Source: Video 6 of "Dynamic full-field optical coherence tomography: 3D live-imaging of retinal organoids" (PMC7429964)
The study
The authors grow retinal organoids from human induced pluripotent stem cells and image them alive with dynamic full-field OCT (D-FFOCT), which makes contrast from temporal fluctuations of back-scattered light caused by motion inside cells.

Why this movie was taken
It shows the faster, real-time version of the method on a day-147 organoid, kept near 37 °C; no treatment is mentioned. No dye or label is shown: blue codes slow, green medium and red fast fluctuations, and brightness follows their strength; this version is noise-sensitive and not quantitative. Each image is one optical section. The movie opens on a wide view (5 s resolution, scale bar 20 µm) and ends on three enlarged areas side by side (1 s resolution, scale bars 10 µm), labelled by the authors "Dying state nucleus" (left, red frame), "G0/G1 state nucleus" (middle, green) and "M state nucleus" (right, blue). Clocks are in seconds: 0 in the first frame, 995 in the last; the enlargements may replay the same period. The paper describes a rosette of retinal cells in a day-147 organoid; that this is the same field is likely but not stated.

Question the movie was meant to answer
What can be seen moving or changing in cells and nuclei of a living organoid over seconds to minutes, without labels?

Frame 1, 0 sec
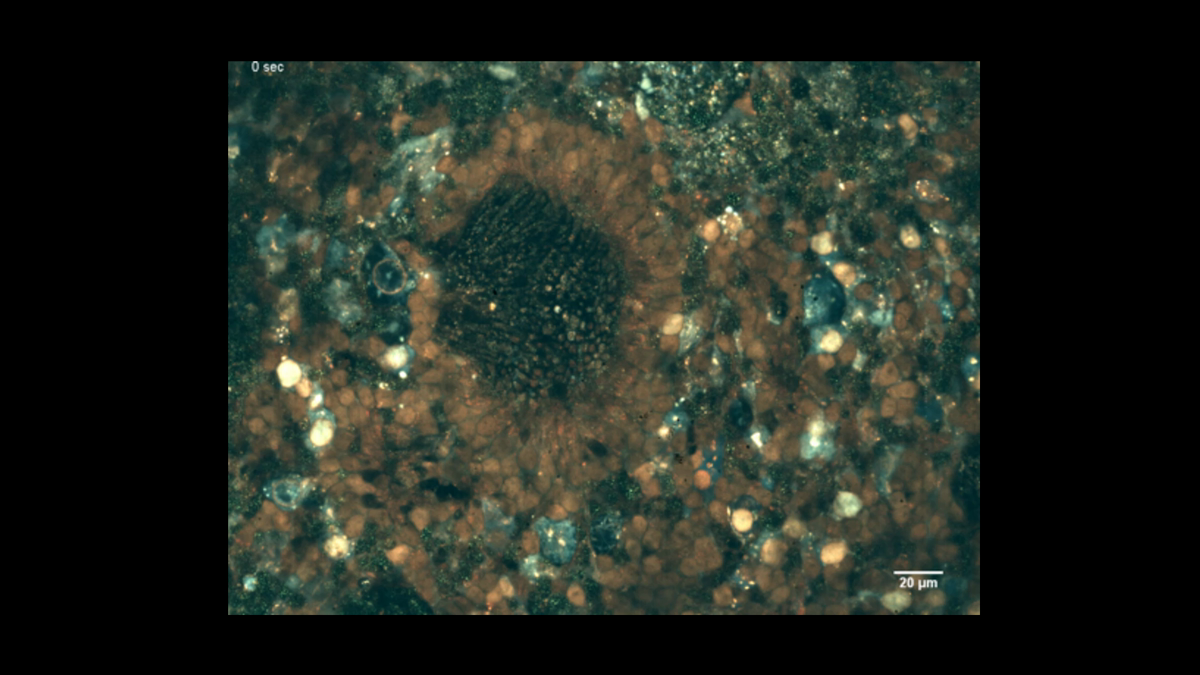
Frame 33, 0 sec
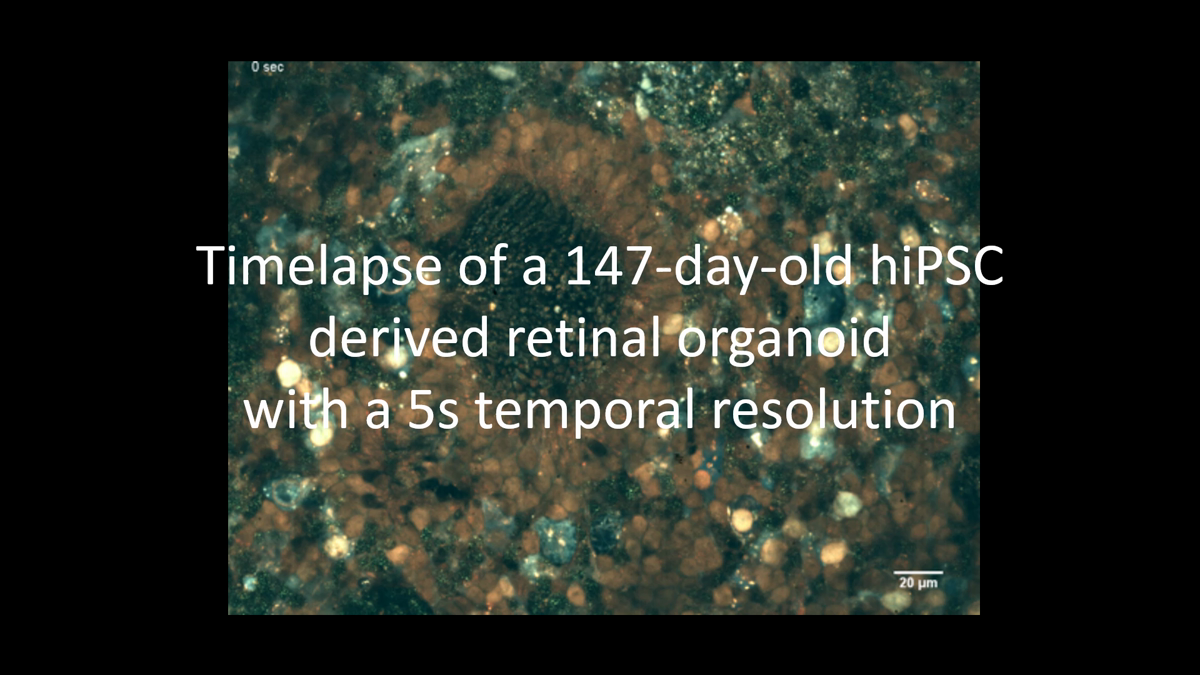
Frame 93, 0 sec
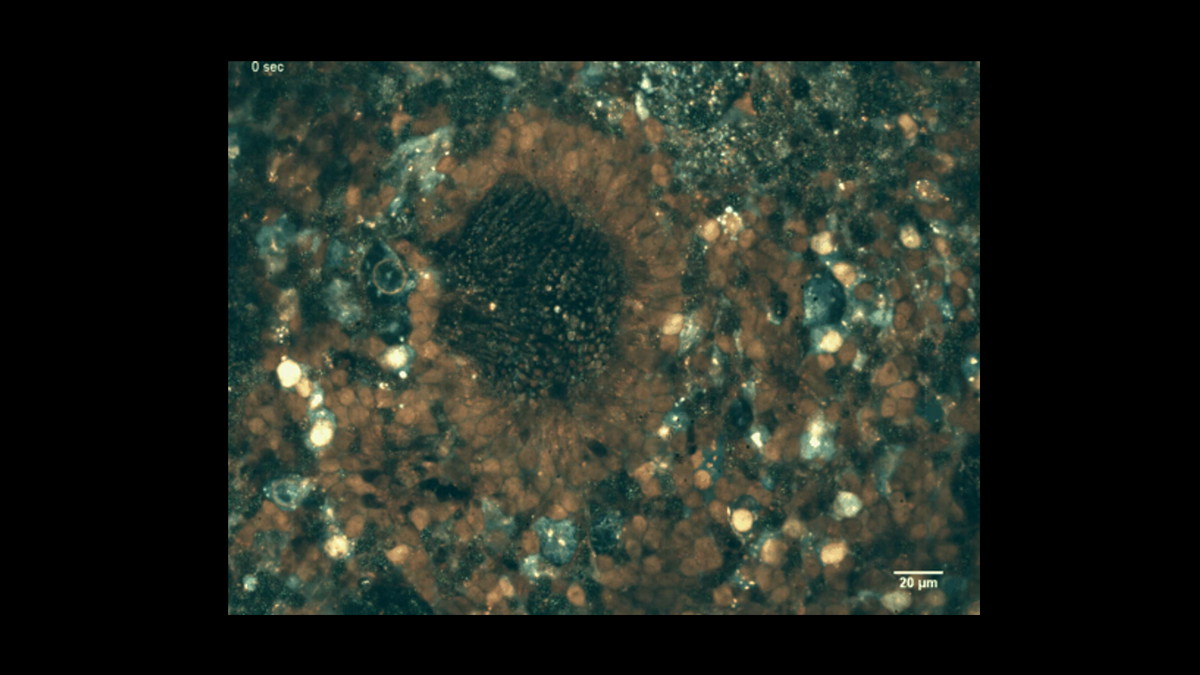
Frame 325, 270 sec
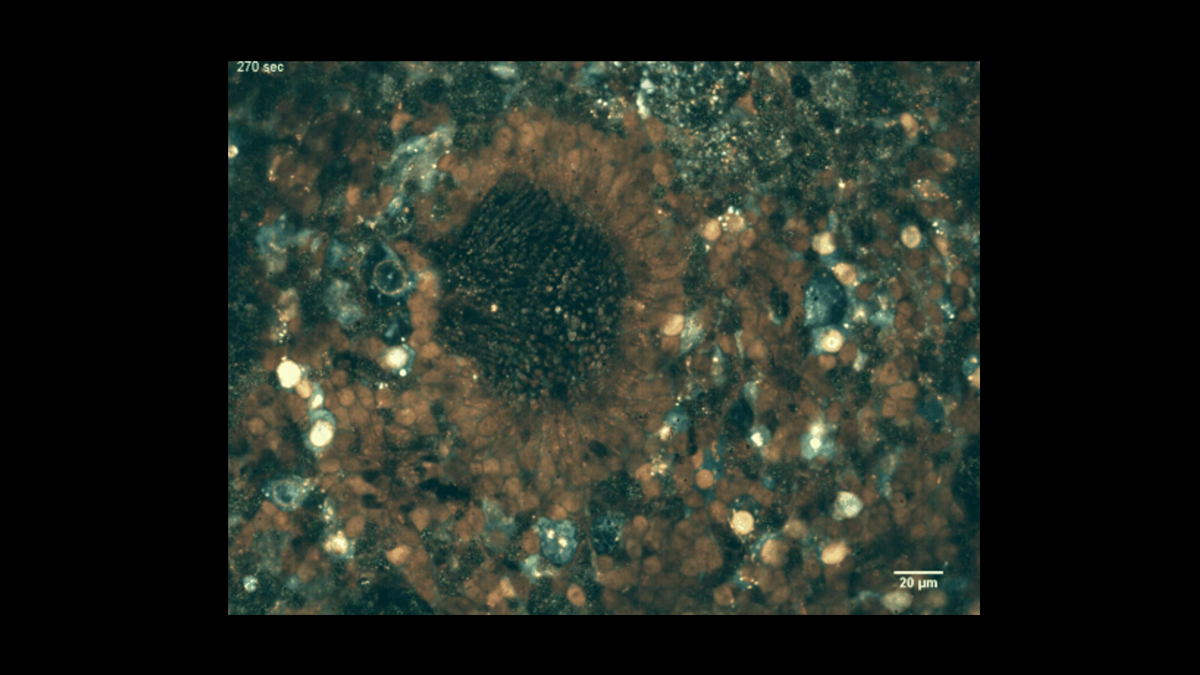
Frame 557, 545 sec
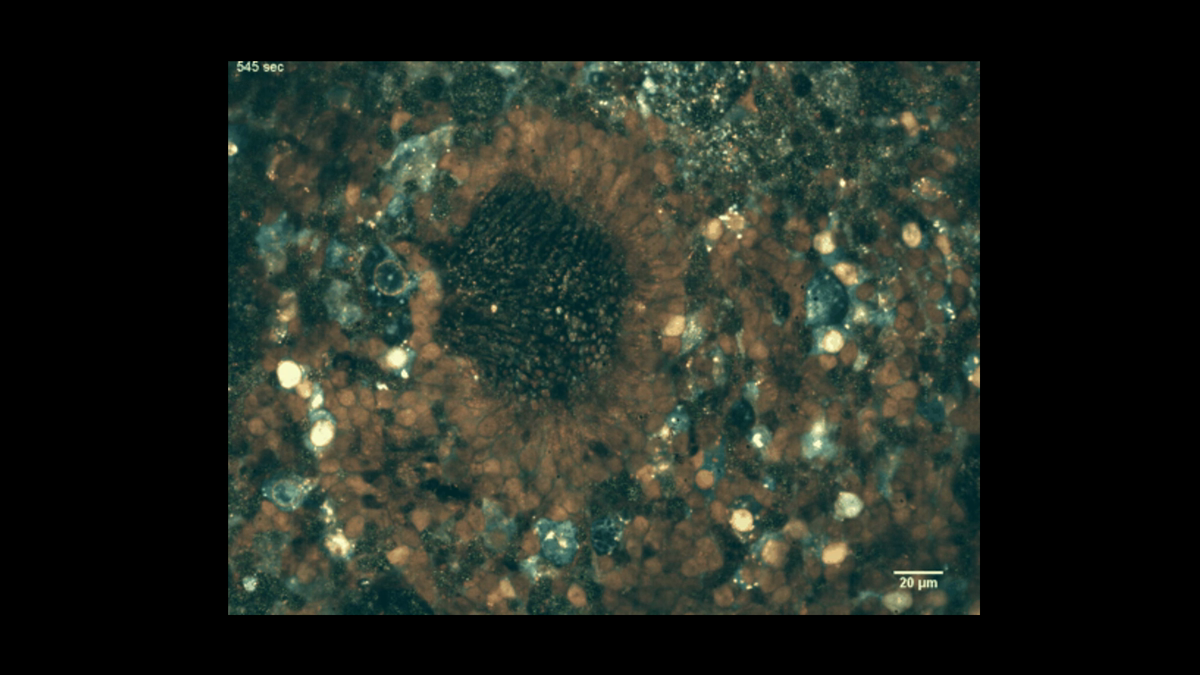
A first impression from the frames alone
A persistent minority of compact nuclei is far more active than its neighbours, and the G0/G1 label does not explain it. Frames: scattered compact bodies, some in short chains, stay much more active than adjacent nuclei for 995 s with little change of size. One is labelled G0/G1 by the authors. Established: most cells at this organoid age should be postmitotic, so the moderately active majority should be G0 as well. Inference: G0/G1 cannot by itself set the strong signal. A cell subtype, a chromatin or transcription state, early stress, or stronger scattering from dense chromatin could, since the signal mixes motion with scattering strength.

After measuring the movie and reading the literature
A few nuclei stay unusually bright for minutes
In one living human retinal organoid about 14 round nuclei fluctuated much more strongly than their neighbours throughout a 17-minute recording; why they do so, and whether the authors' 'G0/G1' label for one of them is right, cannot be told from these movies.

The test that would decide the cause, a cell-cycle, death or cell-type marker on these nuclei with static OCT, does not exist in this material. What follows settles the observation only.

In one field of one day-147 organoid, about 14 large round nuclei, in 12 segmented objects, fluctuate more strongly than their surroundings. 12 of 12 objects are 2.0-2.9 times their local ring, and 12 of 12 end the 995 s within 10% of their starting brightness. Across 463 warm blobs, rank is kept (rho 0.94) and 25 of 30 bright blobs stay above threshold; dim blobs are just as stable. Drift is 0.8 µm, and the same traces register bodies that fade or brighten. The brightest are clipped, so their steadiness is partly hidden, but less-clipped bodies show the same excess.

'Compact' misleads: the bright nuclei are 7.5-10 µm, no smaller than neighbours, and the G0/G1 enlargement's scale bar is about 22% out against the wide view.

Does G0/G1 explain them? The authors write 'may correspond' and show no marker. If most neighbours are postmitotic, as expected, the phase alone cannot pick out a minority; that premise was not checked here, so I cannot tell.

Stress or early death leads, weakly. In Video 2 the one dying body measured holds peak brightness for about 44-52 min, so 17 min of brightness does not exclude dying. Yet its bright area shrinks about 24% between roughly 10 and 27 min, and 11 of 12 objects here hold size within about 15%. In Video 5 bright bodies rise from 3-4 to 36-39 over 3 h, but they were counted, not tracked, so cells entering the plane are not excluded. The same group found brighter nuclei under stress and in dying RPE cells (PMC9187748), but those were condensed and red; these are neither.

A larger cell type remains open: more teal surrounds these nuclei on median, though 5 of 14 have almost none. Stronger scattering also remains open. Nine of 10 listed bright bodies have green/red ratios of 0.82 or more against ordinary medians of 0.75-0.80, but the upper quarter of ordinary blobs overlaps them and the display is non-quantitative.

Bright nuclei under D-FFOCT are in print as normal, stressed, dying or type-specific. What remains new is small: a counted, persistent set of ordinary-sized or larger bright nuclei in one untreated organoid.

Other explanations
1. A larger, distinct cell type, about 30%. For: nuclei at least as large as neighbours; more teal around them (median 17% of halo pixels against 2%; 14 hand-picked against 165; p = 4e-5, not corrected for glow or selection). Against: 5 of 14 have 7% or less teal halo; colours differ among bodies (G/R 0.75-1.03). Untested: any marker.
2. Stronger scattering or larger amplitude with the same motion, about 25%. For: the lower envelope of G/R is the same in blobs of R 150-200 (10th percentile 0.74) as in ordinary ones (0.73-0.76); one of 10 listed bodies sits at 0.75; ordinary blobs' 75th percentile reaches 0.82-0.93, overlapping the bright ones. Against: 9 of 10 listed bodies are at 0.82 or higher, above the ordinary medians of 0.75-0.80 for R 80-150. Clipping, unknown gamma and overlying cytoplasm could produce that shift, so this rival is not excluded.
3. G0/G1 as sole cause (authors' label), about 5%. They write 'may correspond' and show no marker. That most neighbours are also postmitotic is established knowledge in general, not checked for this organoid.
4. Clipping, focus or drift making the minority, under 5%: the excess is in less-clipped nuclei beside ordinary ones in the same section.

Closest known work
Nearest: PMC9187748 (opened), same group: stressed RPE nuclei bright and red; PI-labelled dying cells with condensed (<7 µm) more active nuclei; dead cells dark. Same: a subset of nuclei with raised D-FFOCT signal. Differs: RPE cultures, imposed stress, condensed and red-shifted nuclei. Left as new: only that 12 of 12 bright objects of ordinary-or-larger size in one untreated D147 organoid stay bright for 995 s.
PMC10539404 (opened): d266 organoid with 'yellow nucleus cells', perhaps bipolar, and speckled yellow cells read as dying; no persistence test seen in the passages read.
PMC13181862 (opened): apoptosis in organoids peaks near day 100 and both it and core necrosis are lower at days 130-200, so death at D147 is plausible but past its peak. No OCT seen.
PMC13405923 (opened): sensitivity work; no such nuclear minority in the passages read.
PMC7429964 (source, opened): shows one such nucleus, labelled G0/G1.

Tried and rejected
Clustering: chosen 14 nuclei not closer than random (p = 0.27). Pyknosis by size: not supported. 7.3 µm for the G0/G1 nucleus: rejected, panel bar inconsistent by about 22%. Linear background-subtracted G/R (0.51 against 0.82) overstated the spectral shift; a quadrature floor shrinks it and leaves overlap. My earlier claim that Video 5 shows a state acquired in place is withdrawn: bodies were counted, not tracked. My earlier claim that amplitude alone is insufficient is softened to 'not excluded'.

